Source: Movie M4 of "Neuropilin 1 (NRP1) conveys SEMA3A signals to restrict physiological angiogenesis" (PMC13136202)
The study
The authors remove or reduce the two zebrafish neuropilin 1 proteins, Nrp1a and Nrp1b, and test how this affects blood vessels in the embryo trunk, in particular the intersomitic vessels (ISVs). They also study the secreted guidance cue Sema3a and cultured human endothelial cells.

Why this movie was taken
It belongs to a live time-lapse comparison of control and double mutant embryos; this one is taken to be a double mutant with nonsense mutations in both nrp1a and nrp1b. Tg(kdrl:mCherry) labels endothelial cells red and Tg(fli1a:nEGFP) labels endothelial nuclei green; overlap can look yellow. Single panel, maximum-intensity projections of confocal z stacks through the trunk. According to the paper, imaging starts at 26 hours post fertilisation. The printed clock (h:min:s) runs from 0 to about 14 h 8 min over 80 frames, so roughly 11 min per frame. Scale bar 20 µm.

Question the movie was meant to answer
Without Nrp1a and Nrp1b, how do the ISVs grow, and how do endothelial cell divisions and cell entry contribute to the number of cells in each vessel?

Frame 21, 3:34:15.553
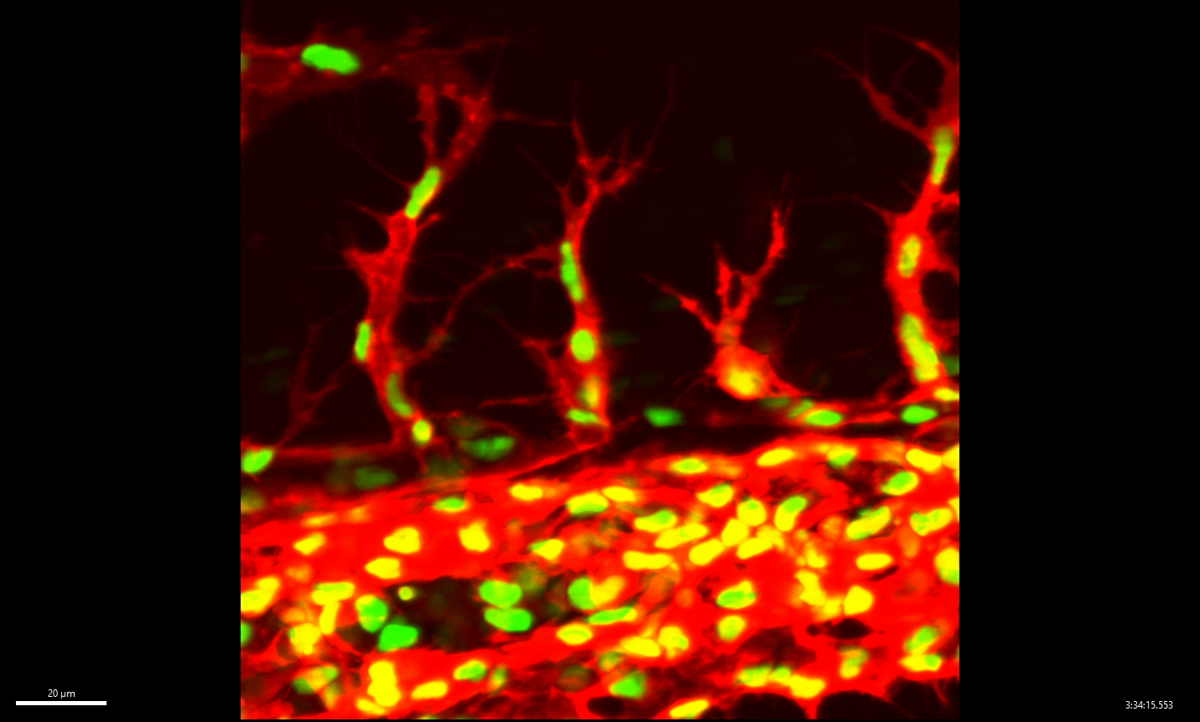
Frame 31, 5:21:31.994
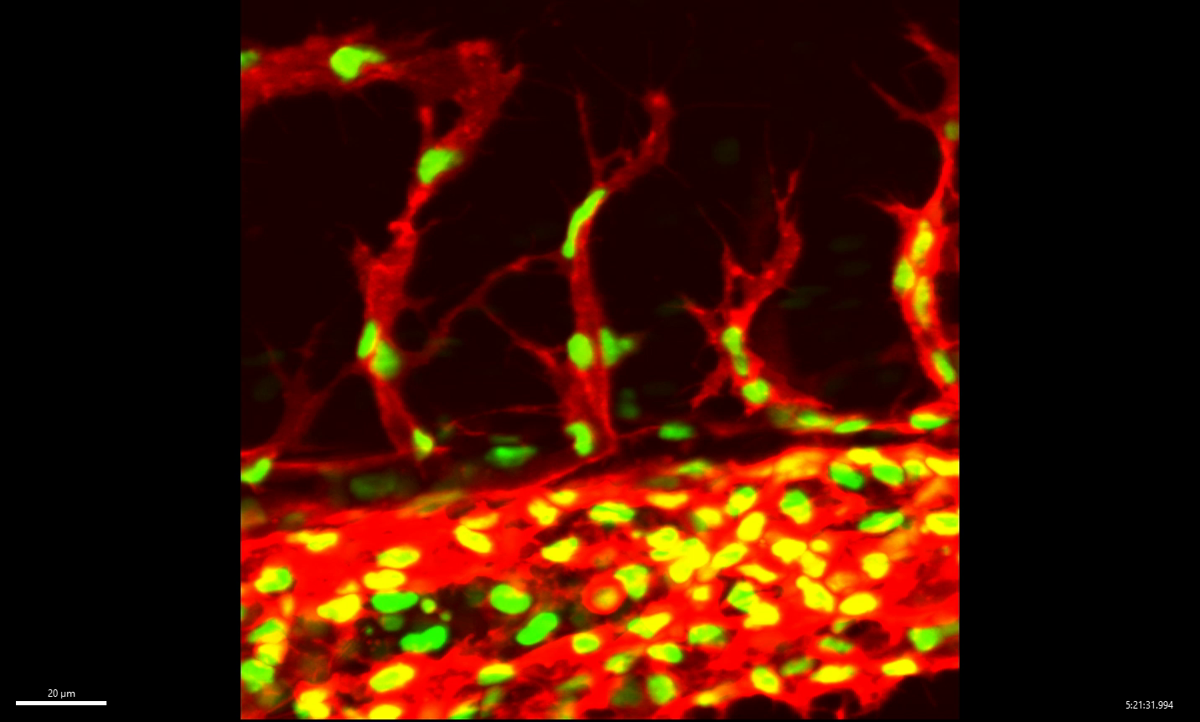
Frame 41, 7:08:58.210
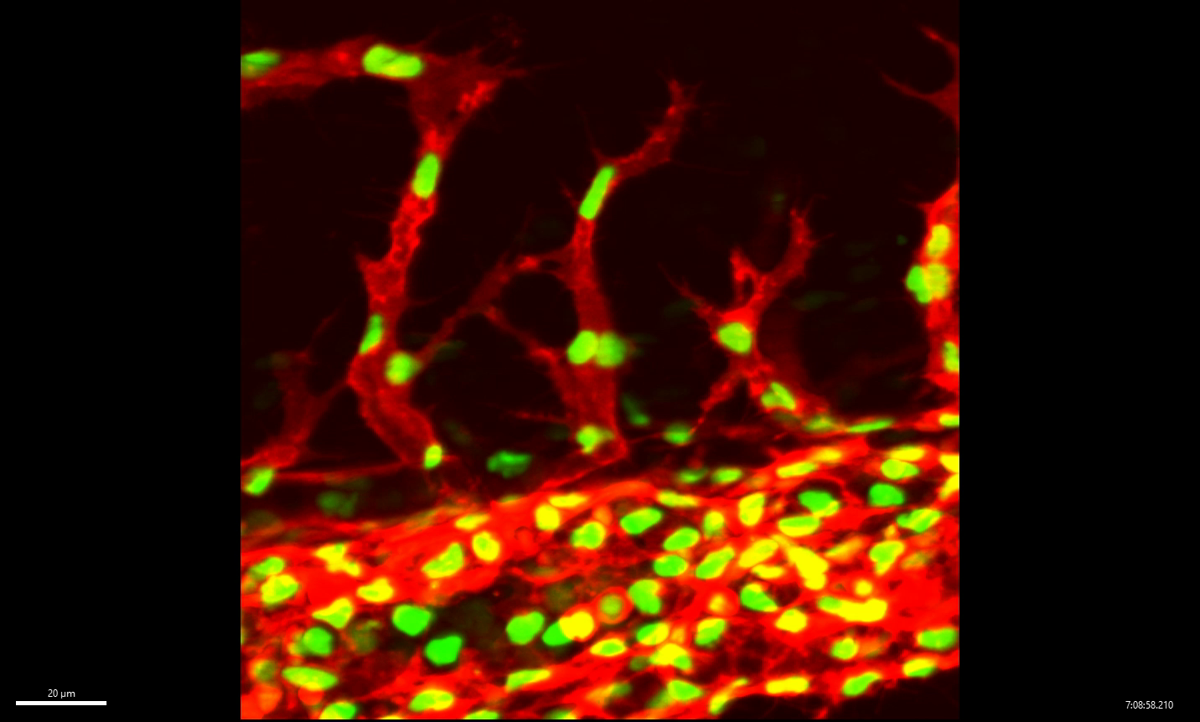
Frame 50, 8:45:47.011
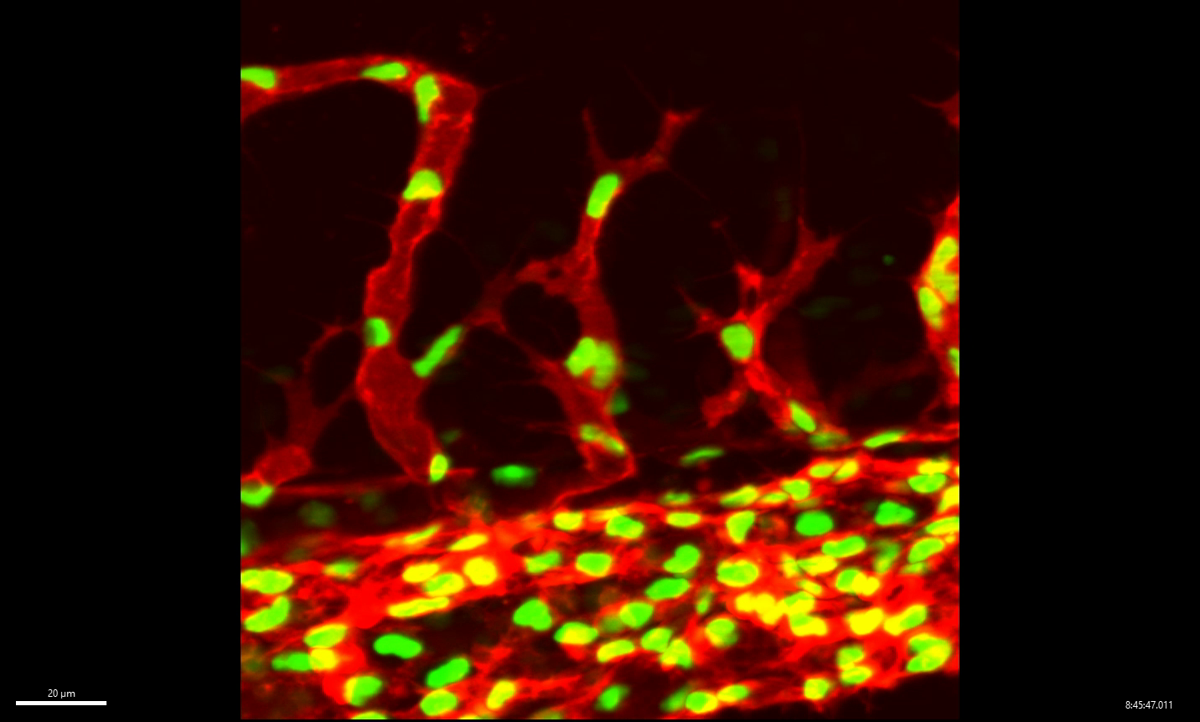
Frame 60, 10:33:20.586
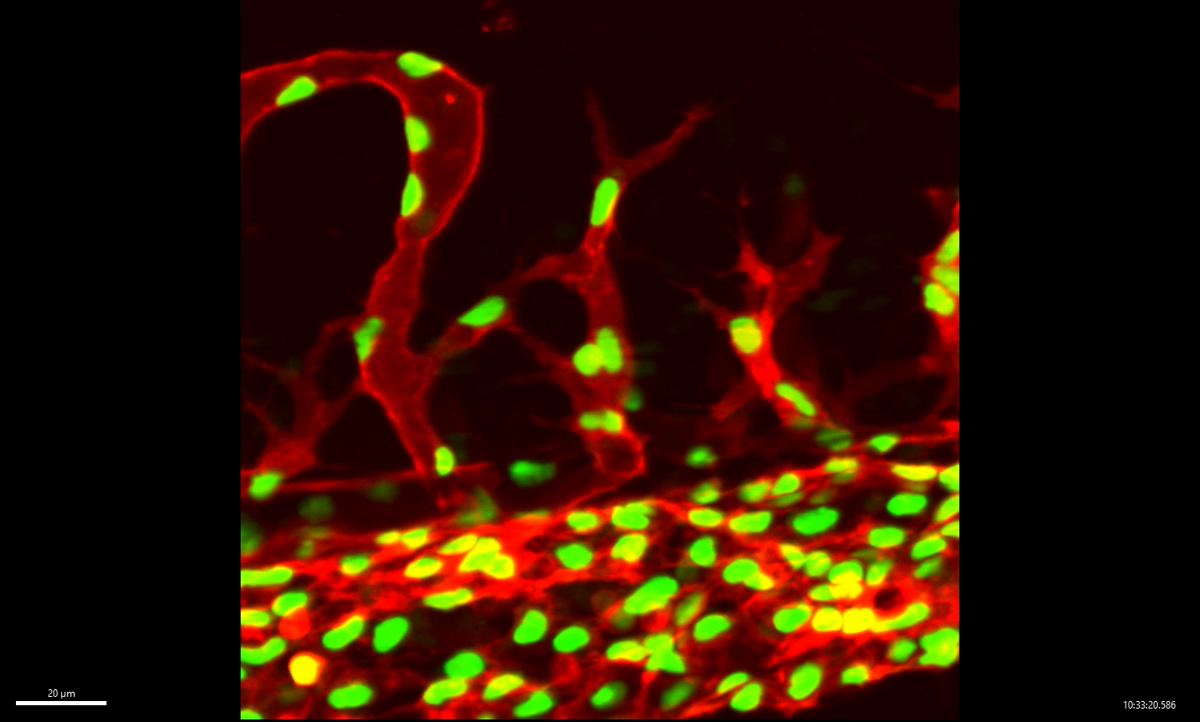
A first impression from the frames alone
A filopodial contact becomes a lasting, cell-bearing lateral bridge between two ISVs. Seen: lateral processes from both sprouts meet at about 1:58, thicken and persist to 14:08. One endothelial nucleus bulges off the arched stalk by about 7:09, enters the bridge by 8:46 and settles midway, while the bridge root opens into a funnel. Known: control ISVs normally contact each other dorsally, and Sema3-PlexinD1 repulsion keeps them in intersomitic paths. Inference: loss of Nrp1 may let chance contacts survive as anastomoses. The bridge also takes a cell away from the stalk, so cell counts per ISV depend on lateral exit, which division plus aortic entry does not capture.

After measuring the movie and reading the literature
A new cell fills a wrong vessel bridge
In one zebrafish embryo lacking both Nrp1 proteins, two neighbouring trunk vessels became joined by a side link that lasted more than 10 hours, and one cell newly born in a vessel later moved into it. The paper already reports such links and marks this one.

What cannot be said comes first: these are flat projections with no junction marker, dye or mosaic, and nuclear entry was seen once. A true junction, blood flow and the causal role of Nrp1 are untested here.

The first reader saw a side contact between two intersomitic vessels become a lasting bridge that takes in a cell. That is there, in 1 embryo. Processes from both sprouts meet at about 2:30-2:40 (an earlier strand at 1:58 is a different filopodium), and the link stays continuous from frame 20 to the end. It becomes Y-shaped; its left part widens several-fold, its right arm does not. One nucleus leaves the arched stalk, travels about 25 um between frames 35 and 60, then sits still in the bridge. Drift is too small to explain this.

Tracking adds one thing. The entering cell is newly born: a cell at the stalk base divides at frames 17-20 and its upper daughter reaches the bridge root by frames 24-26 (identity while touching a neighbour is by eye). Contact came first. Who owned the process could not be settled.

The 1 other double-mutant movie has a similar H-shaped bridge lasting to its last frame. In the double heterozygote 0 of 2 measured gaps is ever spanned. M1, with one wild-type nrp1b allele, shows none by eye, apart from an unclear right edge.

That Nrp1 loss lets chance contacts survive is only partly supported. Of three contacts followed in this mutant, two were lost. Control processes did not reach across, so the visible difference is in reaching the neighbour. Nor does cell entry explain survival: the bridge stood for 4.5-5 h before the nucleus entered.

The paper owns the main finding. It describes bridge-like anastomoses, counts ectopic vessels, marks this bridge in Fig. 2d, and infers that division feeds the ectopic sprouts. Perfused H-shaped links are known from Maeg overexpression, ectopic interconnections from plxnd1 nulls, and filopodia-first anastomosis from normal dorsal fusion.

What remains is one tracked cell illustrating the paper's own inference, plus a bookkeeping point: division and entry are plotted per vessel, lateral exit is not, and the passages read do not say where bridge nuclei are counted. If they were left out, the mutant excess would be understated. This is a modest addition.

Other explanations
1. Projection overlap at different depths. For: single 2D projection, z not available. Against: unbroken for over 10 h, left part widens, two-armed, receives a nucleus. About 0.07.
2. Nucleus passing above or below the bridge. Against: it elongates along the bridge and then stays in its outline. About 0.05.
3. Stalled sprouts generally: neighbours that miss the dorsal vessel keep filopodia longer and so meet. For: the right sprout never connects dorsally, while control sprouts do so early. Not excluded as a contributor. About 0.3.
4. Crowding after division pushes a cell out. For: the stalk has just divided. Against: the link exists at frame 16, before the division at 17-20; but crowding could still drive the later entry. About 0.15.
5. The dividing cell already owned the bridge process and its nucleus followed. For: during division its green signal spreads up the stalk past the bridge root. Unresolved: green on the proximal bridge is only 1-4 grey levels above its surroundings, with no clear rise at division. About 0.4; compatible with the main explanation.
6. Bleaching, drift or splicing artefact. Red dims, but no frames repeat and drift is small. About 0.01.

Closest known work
PMC13136202 (source, opened): nearest; the same bridge in the same movie. Left as new: one tracked nucleus, its birth by division and its entry after contact.
PMC5363618 (Maeg overexpression, opened): an ISV branches mid-way and joins its neighbour in an H shape; most links are lumenised, perfused and not pruned. Same structure, different cause; no bridge-cell lineage in the passages read.
PMC6499541 (GIPC/Plxnd1, opened): plxnd1 nulls form too many, misplaced sprouts that branch excessively and interconnect ectopically. No tracking of a nucleus into a bridge in the passages read.
PMC8380458 (Rasip1, opened): normal anastomosis starts with tip-cell filopodia, then a junction and luminal pocket; tracks ISV nuclei (aortic entry plus division). Same steps at the normal dorsal site.
PMC4401640, PMC4610218 (not opened, abstracts only): endothelial migration in remodelling ('anastomosis in reverse'); division in sprouts.

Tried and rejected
A first path tracer followed the basal filopodium; replaced by a restricted path and a bottleneck score. The automatic track swaps nuclei at frames 28-34; a check was used for lineage. Leaked nuclear GFP in mitosis as a cell fill did not show who owns the bridge process. M1/M2 show no readable clock, so durations there are in frames. M1 was judged by eye only; its right-most vessel has a thick irregular outline at frames 270-296 at the field edge that could not be resolved. M5/M6 (HUVEC) not opened: no ISVs. My earlier idea that nuclear entry rescues a contact was cut back, because the bridge was stable for hours before entry.

